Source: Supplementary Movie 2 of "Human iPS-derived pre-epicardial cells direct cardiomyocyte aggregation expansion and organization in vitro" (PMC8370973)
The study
The authors make pre-epicardial cells (PECs) and cardiomyocytes (CMs) from human induced pluripotent stem cells (BJ-RiPS line), grow them separately or together, and test whether PECs affect how the cardiomyocytes are arranged and how they work.

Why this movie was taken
It is the cardiomyocyte-only control, with no PECs added, at day 7 of culture. It is the counterpart of a similar movie of a PEC-CM co-culture. The culture is under electrical pacing (20 V, 0.6 ms pulses, 0.7 Hz, as given in the movie legend). It is a single panel that looks like transmitted-light (phase-contrast type) imaging; no fluorescent marker is visible, so colours and bright halos do not report a label. No clock, scale bar or text is seen in the frames supplied; frame interval, magnification and the exact substrate are not stated for this movie. The file has 313 frames, of which about 168 are distinct, so many are repeats.

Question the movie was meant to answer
What movement, if any, does a cardiomyocyte-only culture show under electrical pacing, and how is it distributed across the field in space and time?

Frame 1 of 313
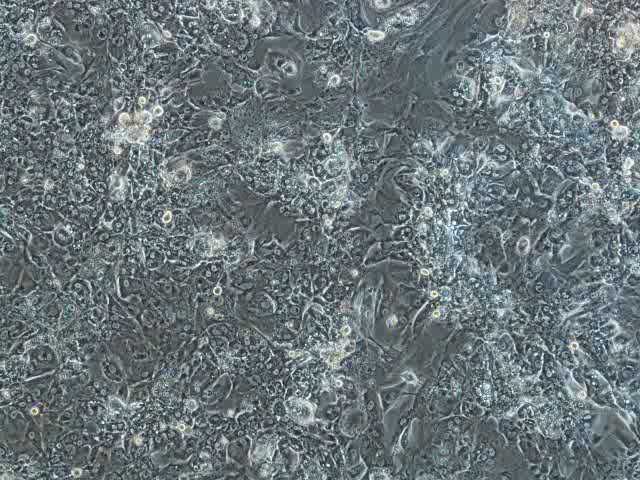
These are human iPSC-derived cardiomyocytes after seven days in culture without pre-epicardial cells, and they form a patchy, multi-directional layer rather than an aligned sheet. Crowded, granular, refractile islands of cells, some probably piled up, are separated by thin, smooth areas holding broad, flat, streaked cells. Those flat cells could be well-spread cardiomyocytes or residual non-myocytes from the differentiation; without a marker, shape cannot decide. Short cell edges and processes point in many directions, with only local bundles running in parallel. The scattered bright, rounded bodies are probably dying or loosely attached cells.

From other work, a pacing pulse depolarises cardiomyocytes, calcium enters through L-type channels and triggers further release from the sarcoplasmic reticulum, and sarcomeres shorten. Gap junctions pass the excitation on, while adherens junctions and desmosomes transmit the pull. At 0.7 Hz, a captured culture should twitch about every 1.4 s. The movie therefore tests whether these cells follow the pulses, and whether they move as one sheet or as separate islands.

A single still cannot show whether the cells are contracted or relaxed. The uneven layer makes patchy coupling plausible, but crowded islands may also simply show motion better than thin areas.

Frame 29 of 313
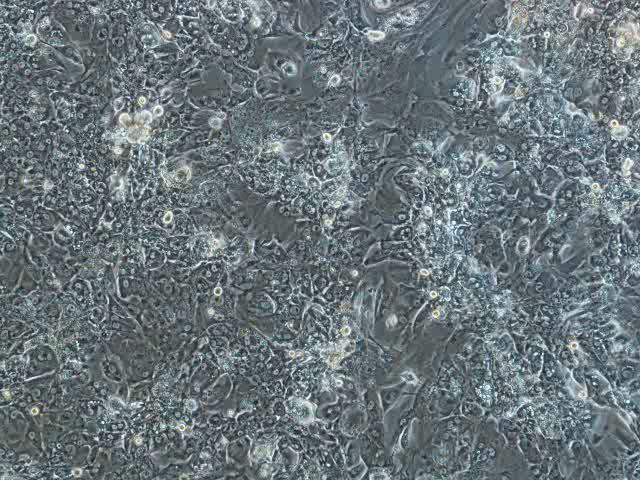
The cardiomyocytes finish relaxing from a beat that was already under way, then rest. At the start the crowded cells of the right-hand island, those beside the rounded cluster and those in the lower-right group are still drawn toward local foci; within about eight frames nearly all of that displacement is gone. From other work, relaxation follows when calcium is pumped back into the sarcoplasmic reticulum and extruded, so crossbridges detach and the stretched cells and substrate recoil.

The excursion is tiny, less than a tenth of a small rounded cell's width, which is why cell borders seem to hold their spacing. The broad, streaked flat cells between the islands hardly move, so this is local recoil and not drift of the whole dish. About twenty frames of diastole follow. Right at the end a faint new pull may be appearing beside the rounded cluster and inside the right-hand island, but it is too small to call a beat yet.

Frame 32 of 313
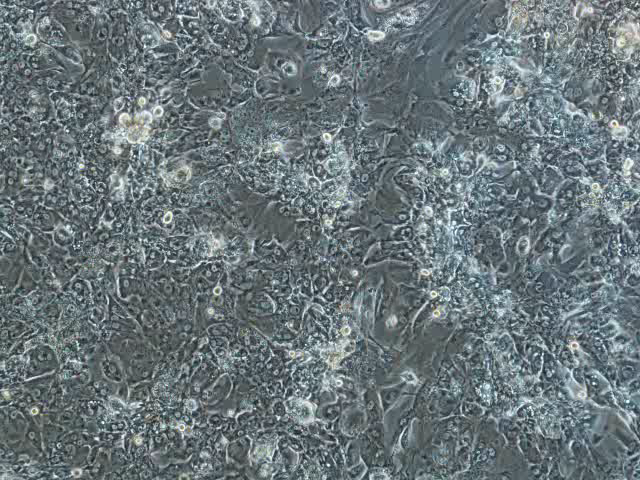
The cardiomyocytes begin a beat here, and they begin it in many places at once. In the right-hand island, cells on the flank bordering the flat central cells are pulled into the island while cells deeper inside move back toward them, so the island shortens onto a focus. Cells beside the rounded cluster gather toward their own focus, and the lower-right crowded group does the same. The branched borders are dragged away from the oval cell, which itself stays almost still, as does the crescent-shaped cell.

Within about three frames, roughly 0.1 s if playback is near 30 frames per second, the moving cells reach about three-quarters of their final displacement, still under a tenth of a small rounded cell's width. That is the speed expected of an electrically triggered twitch, with calcium release driving crossbridge cycling, and too fast for crawling. Starting almost together suggests that the pacing pulse or fast conduction excites separate islands, though no pulse marker or voltage signal is shown.

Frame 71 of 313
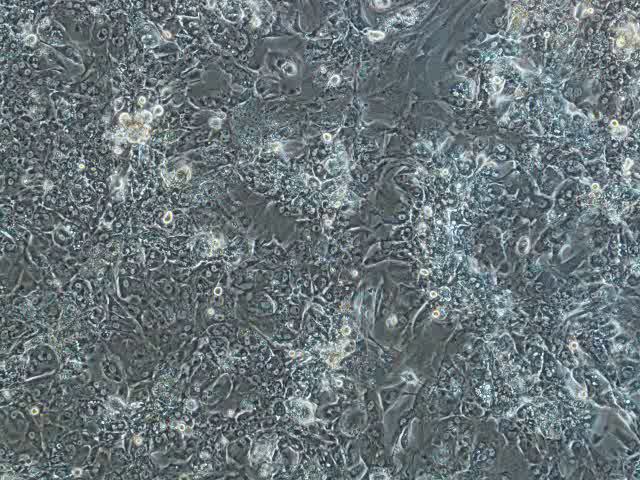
The cardiomyocytes complete a full twitch and return to rest. Shortening peaks about five to eight frames after onset, holds as a rounded plateau, is half relaxed near eighteen frames and is almost gone by about twenty-eight. At 30 frames per second, which is not stated, that is a peak near 0.2 s and a half-width of about 0.6 s, plausible for paced iPSC-derived cardiomyocytes. Relaxation is much slower than the upstroke, as expected when calcium removal and recoil, not calcium release, set the pace.

The right-hand island shortens by only about 2 to 3% across its active flank. Its paired rounded cells are carried along, while the oval cell in the thin interior barely moves and the streaked flat cells nearer the top stay put. Short pulls in different directions meet at separate foci, so much of the force probably stays within each island or is held by the substrate. The flat cells could be non-myocytes, or myocytes too firmly attached to move.

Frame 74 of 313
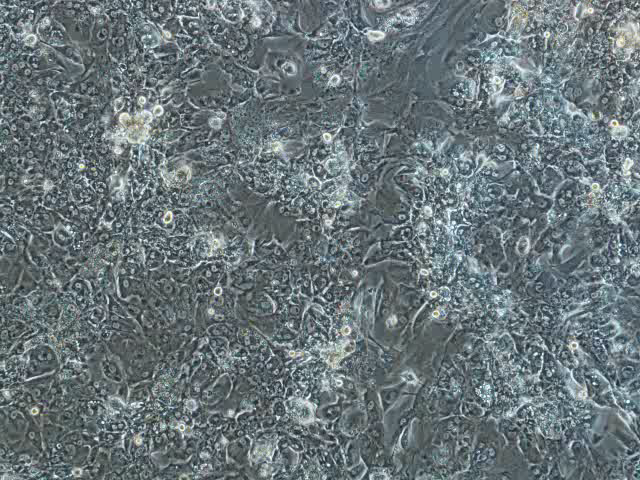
The cardiomyocytes are in diastole. The right-hand island, the lower-right group and the flat cells stay at their resting positions after the full twitch just completed, with no inward pull in most of the layer. In resting cells the membrane is repolarised, cytosolic calcium is low and sarcomeres are back to length, so this stillness is the normal interval between beats and not evidence that pacing failed.

A slight displacement may be starting in the crowded cells beside the rounded cluster and in the middle of the right-hand island, where faint movement also seemed to come first before the previous beat. Those sites could be early to activate, but video coding can spread movement over neighbouring frames, so this is only a hint.

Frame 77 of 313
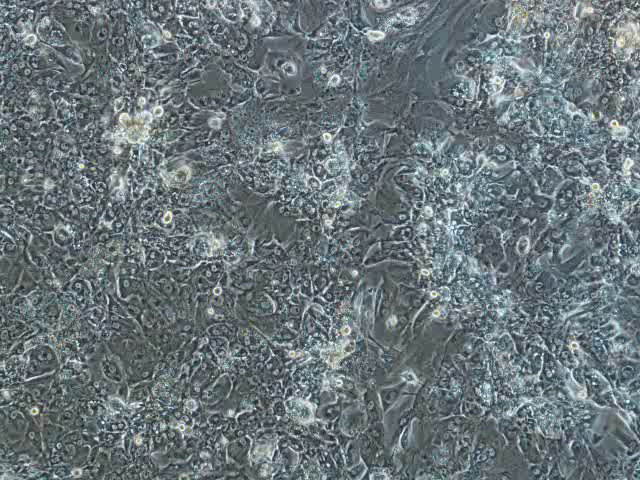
The cardiomyocytes start a second beat, 45 frames after the first. The inner flank of the right-hand island moves into the island, the deeper cells move back toward it, and the branched borders are pulled away from the oval cell, just as before. The island is not alone: cells beside the rounded cluster and in the lower-right group converge on their own foci in the same step. The oval and crescent-shaped cells and the streaked flat cells again stay nearly still.

The same map of pulls recurring with the same sharp upstroke identifies these small shifts as contraction; video compression would not repeat one converging pattern. At 30 frames per second the interval is 1.5 s, close to the 1.43 s expected at 0.7 Hz, so the cells are probably following the pulses. A spontaneous rhythm at a similar rate could look the same, because the pulses themselves are not visible.

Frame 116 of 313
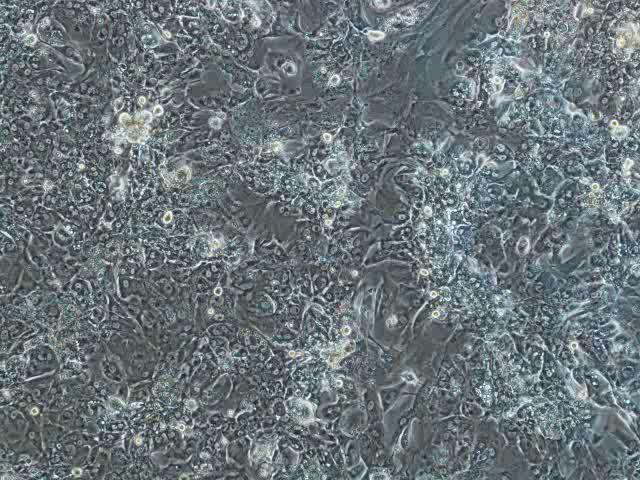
The cardiomyocytes carry the second beat through to full relaxation. The crowded flank of the right-hand island, the cells beside the rounded cluster and the lower-right group reach their greatest displacement about eight to eleven frames after onset, are half relaxed near eighteen frames and are close to rest some twenty frames after onset. They then stay quiet to the end of the interval. The size and direction of each local pull match the previous beat closely.

Such repeatability says that the layer's mechanics, not chance firing, set where it moves: the same cells shorten and the same weakly contracting or well-anchored cells yield or hold. Other work on iPSC-derived cardiomyocyte monolayers on rigid surfaces found contraction patterns that differ from place to place yet repeat from beat to beat, although voltage was alike across the sheet (PMC9299844). The substrate here is not stated, so that explanation is only a possibility for this culture.

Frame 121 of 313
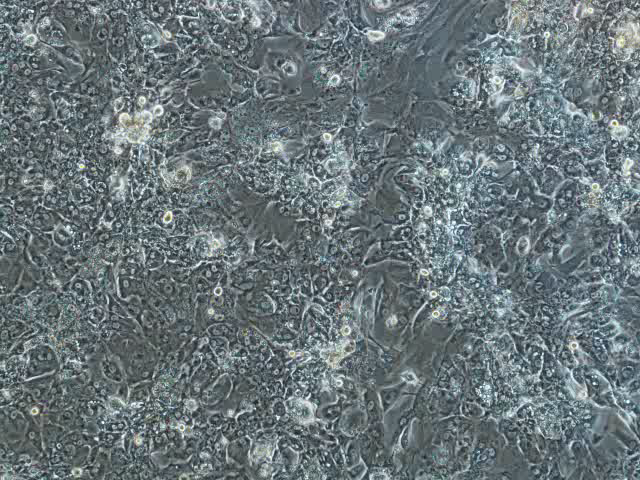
The cardiomyocytes rest through this short interval, relaxed after the second beat. The right-hand island and its branched borders, the lower-right group and the flat cells stay at their diastolic positions. A slight shift beside the rounded cluster at the very end is too small to interpret.

The first two beats were 45 frames apart. If the rhythm is steady, the next should begin at about frame 122, so the quiet here is expected late diastole. The cells have removed the calcium of the last twitch, and their sodium and calcium channels should have recovered enough to respond to another pulse. Whether they do so on time is a better test of pacing than movement within any single beat.

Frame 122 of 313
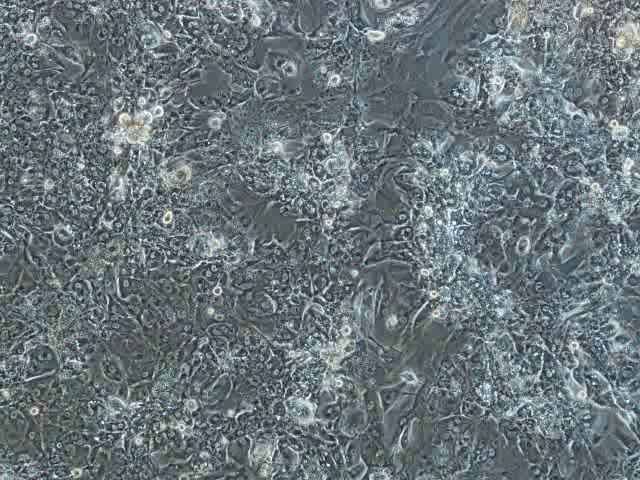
The cardiomyocytes begin a third beat, exactly 45 frames after the second. The right-hand island again closes on its inner focus, carrying the branched borders and paired rounded cells, while the cells beside the rounded cluster and the lower-right group shorten toward theirs. About four-fifths of the peak displacement appears in this one step. The oval cell and streaked flat cells remain nearly still.

The video is also refreshed here, so fine texture changes everywhere, including over flat cells that do not move. The shortening is separate from that change, because its directions match the two earlier beats. The recording tends to update in steps of a few frames, so the true speed of the upstroke is not resolved.

Two equal intervals and three matching upstrokes make a regular, coordinated rhythm. With 0.7 Hz pacing applied, capture is the simplest explanation, though the stimulus is not recorded in the picture.

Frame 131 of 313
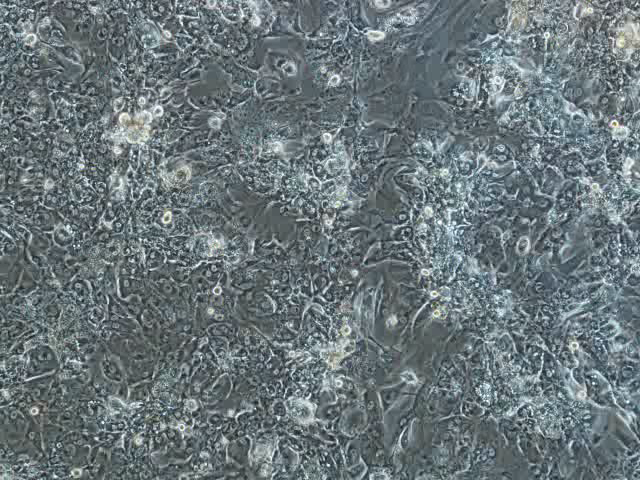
The cardiomyocytes hold the third contraction. The inner flank of the right-hand island, the branched borders and the paired rounded cells creep a little further inward after the upstroke, then plateau near peak shortening. The layer looks still between neighbouring frames because it is sustained in the shortened state, with calcium still high enough for crossbridges to keep cycling, and not because it is at rest.

The rounded cluster behaves differently. It is shifted early in the beat and then slips partly back, while cells in the right-hand island are still shortening; it did the same in the earlier beats. The cluster probably rides passively on the layer, so its early return suggests that nearby cells relax sooner, or that a neighbouring focus tugs it back. Such mechanical competition is easier in a layer whose cells pull in many directions.

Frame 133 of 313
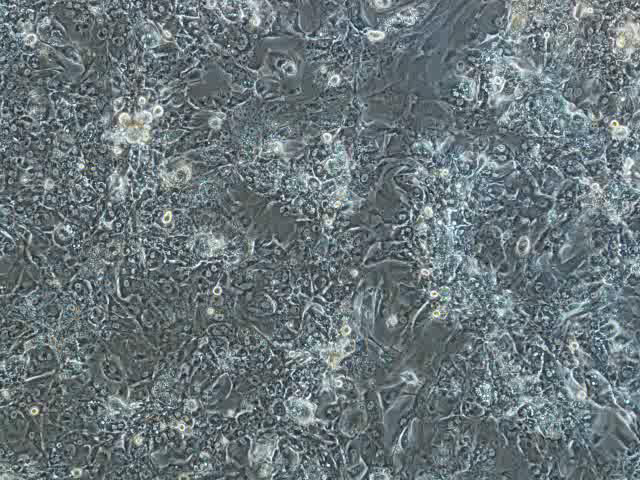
The cardiomyocytes stay shortened on the plateau of the third beat. The right-hand island, the lower-right group and the cells beside the rounded cluster remain displaced toward their foci, with almost no further movement over these two frames. At this point crossbridge force is balanced by substrate adhesion, by the stretched thin areas and by neighbouring cells pulling in other directions.

A granular mound near the curved process loses its bright, sharp core, and fine texture changes across much of the culture with blocky boundaries. That is a video refresh, so it should not be read as cells thickening or rounding up as they contract. The displacement toward the foci does not change appreciably with it.

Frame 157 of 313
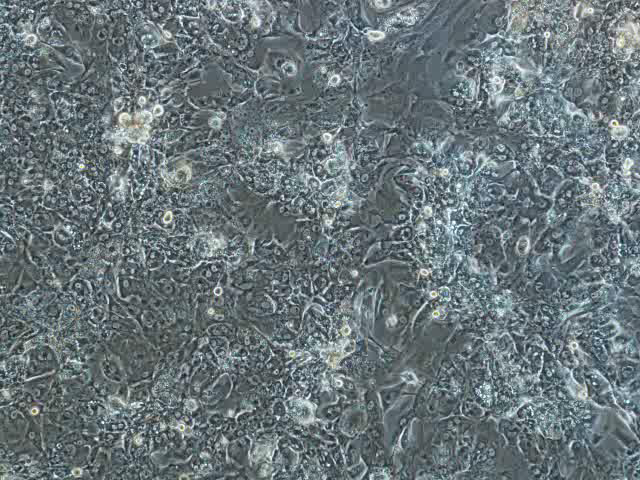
The cardiomyocytes relax from the third beat and return to diastole. The island's inner flank, branched borders and paired rounded cells recoil together from about four frames into the interval, pass half-relaxation near frame 140 and are near their resting positions by about frame 145 to 150. The cells beside the rounded cluster and the lower-right group do the same, and the layer then stays quiet.

The recoil retraces the inward path, as expected when calcium removal lets crossbridges detach and the elastic substrate and stretched neighbours pull the cells back. The cells regain the same diastolic positions as before, so relaxation is complete between beats and there is no sign of residual shortening, which slow or incomplete calcium removal could leave. The late change in fine texture carries no displacement.

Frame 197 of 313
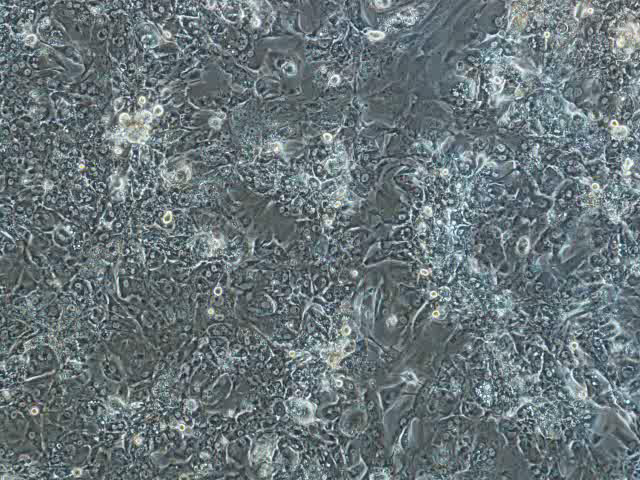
The cardiomyocytes run through a complete fourth beat, starting at about frame 167, again 45 frames after the one before. Shortening spreads over the same foci in the right-hand island, beside the rounded cluster and in the lower-right group, peaks within about eight frames, is half relaxed near frame 185 and is back to rest by about frame 193. The interval both opens and closes in diastole, so its first and last moments look alike although a whole twitch lies between them.

Peak displacement and the direction of each pull match the earlier beats, so force is neither building up nor fading from beat to beat. That steadiness argues for consistent excitation of the same cells and against sporadic local firing. It does not show how much force they make, because adhesion and opposing pulls can hide tension from view.

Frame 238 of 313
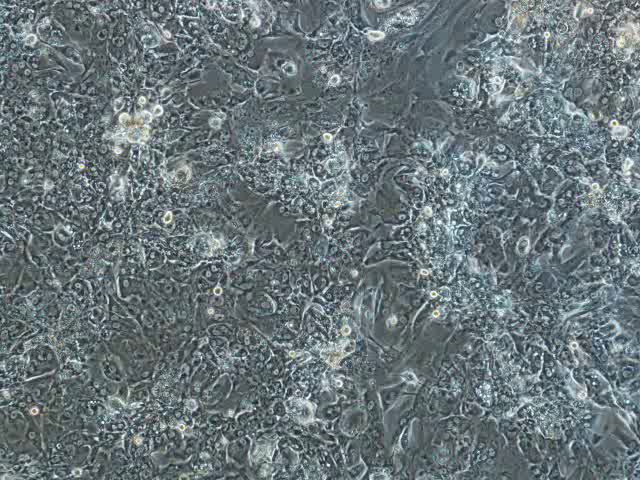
The cardiomyocytes contract and relax again, their fifth upstroke falling near frame 212, on the same 45-frame rhythm. The right-hand island shortens onto its inner focus and drags the branched borders away from the nearly still oval cell. Cells beside the rounded cluster and in the lower-right group shorten within the same few frames, and all are half relaxed near frame 229 and almost at rest by the end.

Separate islands, divided by flat cells that scarcely move, therefore start together to within about 0.1 s at 30 frames per second. In the first steps the cluster side and the island's inner flank tend to be further advanced than the far right edge and the upper-right group, as in earlier beats, so small activation or mechanical delays may exist. Electrical coupling through the quiet areas could synchronise the islands, but a field pulse can also excite each one directly, so their timing alone does not prove gap-junction conduction.

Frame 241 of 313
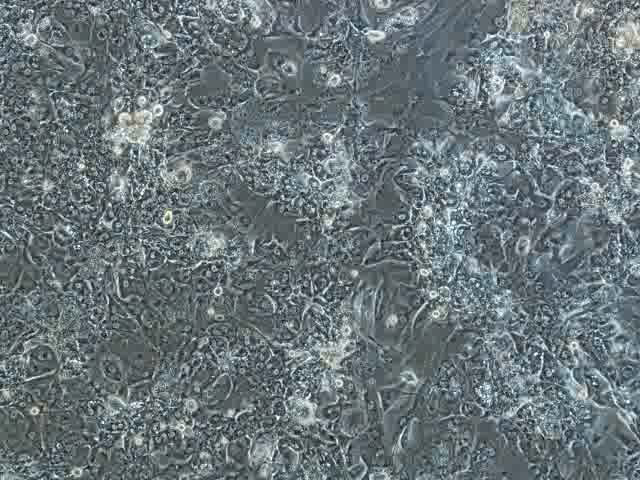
The cardiomyocytes are relaxed after the fifth beat. The right-hand island, branched borders, paired rounded cells and the cells beside the rounded cluster stay at their resting positions, with no shared pull toward the foci. The layer's sudden loss of fine detail comes from a coarse video refresh. It should not be read as flat cells spreading, or as rounded cells losing their halos through death or detachment.

This moment is a useful comparison. A strong change in texture occurs in diastole without the converging displacement seen at each upstroke, so the beats described earlier cannot be explained by refreshes alone. The cells are simply between contractions, and the next would be due about 45 frames after the last.

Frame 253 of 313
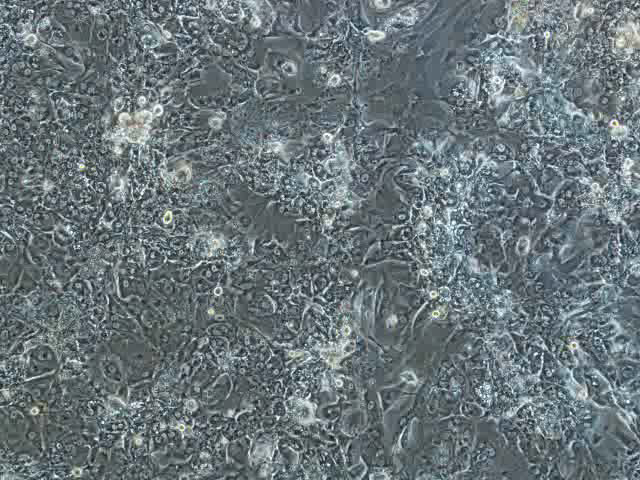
The cardiomyocytes remain in diastole. The crowded flank of the right-hand island, its branched borders and paired rounded cells, the cells beside the rounded cluster and the lower-right group all hold their resting positions, as they did in the late phase of every earlier cycle.

The relaxed state is flat, without a slow creep toward the foci that would suggest incomplete relaxation or contracture between beats. Several rounded cells across the culture regain crisp, bright rims without moving, which supports reading the earlier loss of detail as video refresh and not as cell death or detachment. At the established rhythm this quiet period should end within a few frames.

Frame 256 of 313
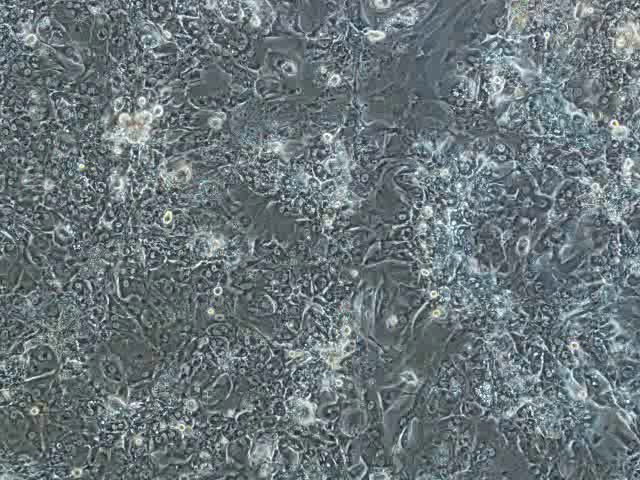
The cardiomyocytes begin a sixth beat. The inner flank of the right-hand island starts moving into the island, the deeper cells move back toward it, and the branched borders are drawn away from the oval cell, which stays still. Cells beside the rounded cluster and in the lower-right group start in the same step. The moving cells have covered a little over half of their usual excursion, so the upstroke is caught partway.

This onset comes about 44 frames after the fifth, and four beats after the one near frame 77, keeping time to within a frame or so. Such regularity is more than spontaneous firing at shifting sites would be expected to give. It fits pacing at about 0.7 Hz if playback is near 30 frames per second, although a single stable pacemaker within the layer cannot be excluded without seeing the pulses.

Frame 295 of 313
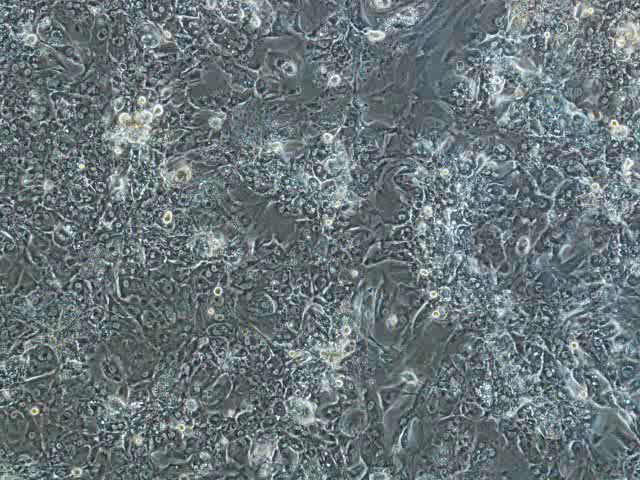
The cardiomyocytes complete the sixth beat. Shortening grows to its usual peak by about frame 265, is half relaxed near frame 274 and is close to rest by about frame 280, after which the layer is quiet. The right-hand island, the cells beside the rounded cluster and the lower-right group follow the same course, and the paired rounded cells are carried inward and released with them. The oval cell moves very little throughout.

The twitch again shows a fast rise, a plateau and a slower fall, with the active phase filling a little over half of the cycle. The unchanged size suggests that these cells reload their calcium stores fully at this rate. The excursion stays small, probably because the short pulls are spread over separate, differently directed foci and resisted by adhesion, but force itself is not measured here.

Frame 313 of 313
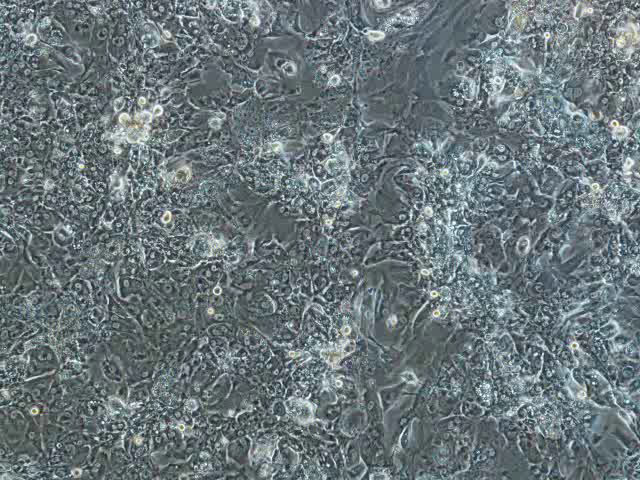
The cardiomyocytes begin a seventh beat near frame 301 and are still shortened when the movie ends. The right-hand island has closed on its inner focus, the paired rounded cells and branched borders are displaced with it, and cells beside the rounded cluster and in the lower-right group are held toward their own foci. The rounded cluster again shifts early and then slips partly back. The recording stops on the plateau, so this relaxation is not seen.

Seven upstrokes at intervals of 44 to 45 frames, with nearly the same pattern each time, show a regular and coordinated but small contraction. If playback is near 30 frames per second this is close to the 0.7 Hz pacing, so capture is likely, not proven. Movement is patchy: crowded groups pull in different directions toward local centres, while the streaked flat cells stay almost still. That fits disordered myofibrils and uneven myocyte content, but neither is imaged. This control alone cannot show what adding PECs would change.

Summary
Paced cardiomyocytes normally depolarise, raise cytosolic calcium and shorten their sarcomeres, while gap junctions spread excitation and adhesive junctions transmit force. Here, day-7 cardiomyocytes cultured without PECs form a patchy, multidirectional layer of crowded islands separated by thin areas of flat cells (frame 1).

The layer beats regularly but weakly. The movie opens as one beat relaxes, then shows upstrokes near frames 32, 77, 122, 167, 212, 256 and 301; the last is still shortened at frame 313. Each rises mostly within about three frames, peaks after five to eleven, is half relaxed near eighteen and is largely at rest by twenty to twenty-eight. The largest movements are only about a tenth of a small rounded cell's width, so cell spacing looks unchanged by eye. The right-hand island shortens by about 2 to 3% across its active flank. The abrupt texture changes near frames 122 and 241 include video refreshes; the first coincides with a beat, while the second falls in diastole and brings no pull.

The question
This movie answers the question well for movement, less well for its cause. Just over half of the layer moves measurably with every beat. Crowded cells converge on separate local foci, beside the rounded cluster, in the right-hand island and in the lower-right and upper-right groups, while the streaked flat cells stay almost still. The pulls point in different directions, so there is no net movement of the sheet. The groups start together within about three frames, and their directions and sizes repeat almost exactly.

Upstrokes are 44 to 45 frames apart. If playback is 30 frames per second, which is not stated, that is 1.5 s (0.67 Hz), close to the 0.7 Hz pacing, so capture is likely. It is not proven, because the pulses are not visible. In the counterpart co-culture movie beats are about 54 frames apart, so the two files cannot share both frame rate and beat rate. Movement there is several times larger and more widespread, but magnification is unstated and this is one field of each.

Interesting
First, timing is shared while mechanics are patchy. Islands divided by nearly still cells twitch together, which could reflect conduction between them or direct excitation of each by the field pulse. The timing is clear to about 0.1 s; the cause is unknown. Optical mapping with point instead of field pacing, with and without gap-junction block, would separate these.

Second, the rounded cluster shifts early in each beat and slips back while cells in the right-hand island are still shortened. Neighbouring foci may compete mechanically: other monolayers on rigid surfaces show locally varied, repeatable contraction despite similar action potentials (PMC9299844). The movement is repeatable; the explanation is a guess. Repeating the recording on a soft hydrogel, with voltage imaging and traction-force microscopy, would test it.

Third, flat, streaked cells between the islands barely move. They could be residual non-myocytes or well-spread, firmly attached myocytes. Their stillness is clear; identity is a guess. Staining for cardiac troponin T, vimentin and connexin 43 after recording the same field would distinguish these.

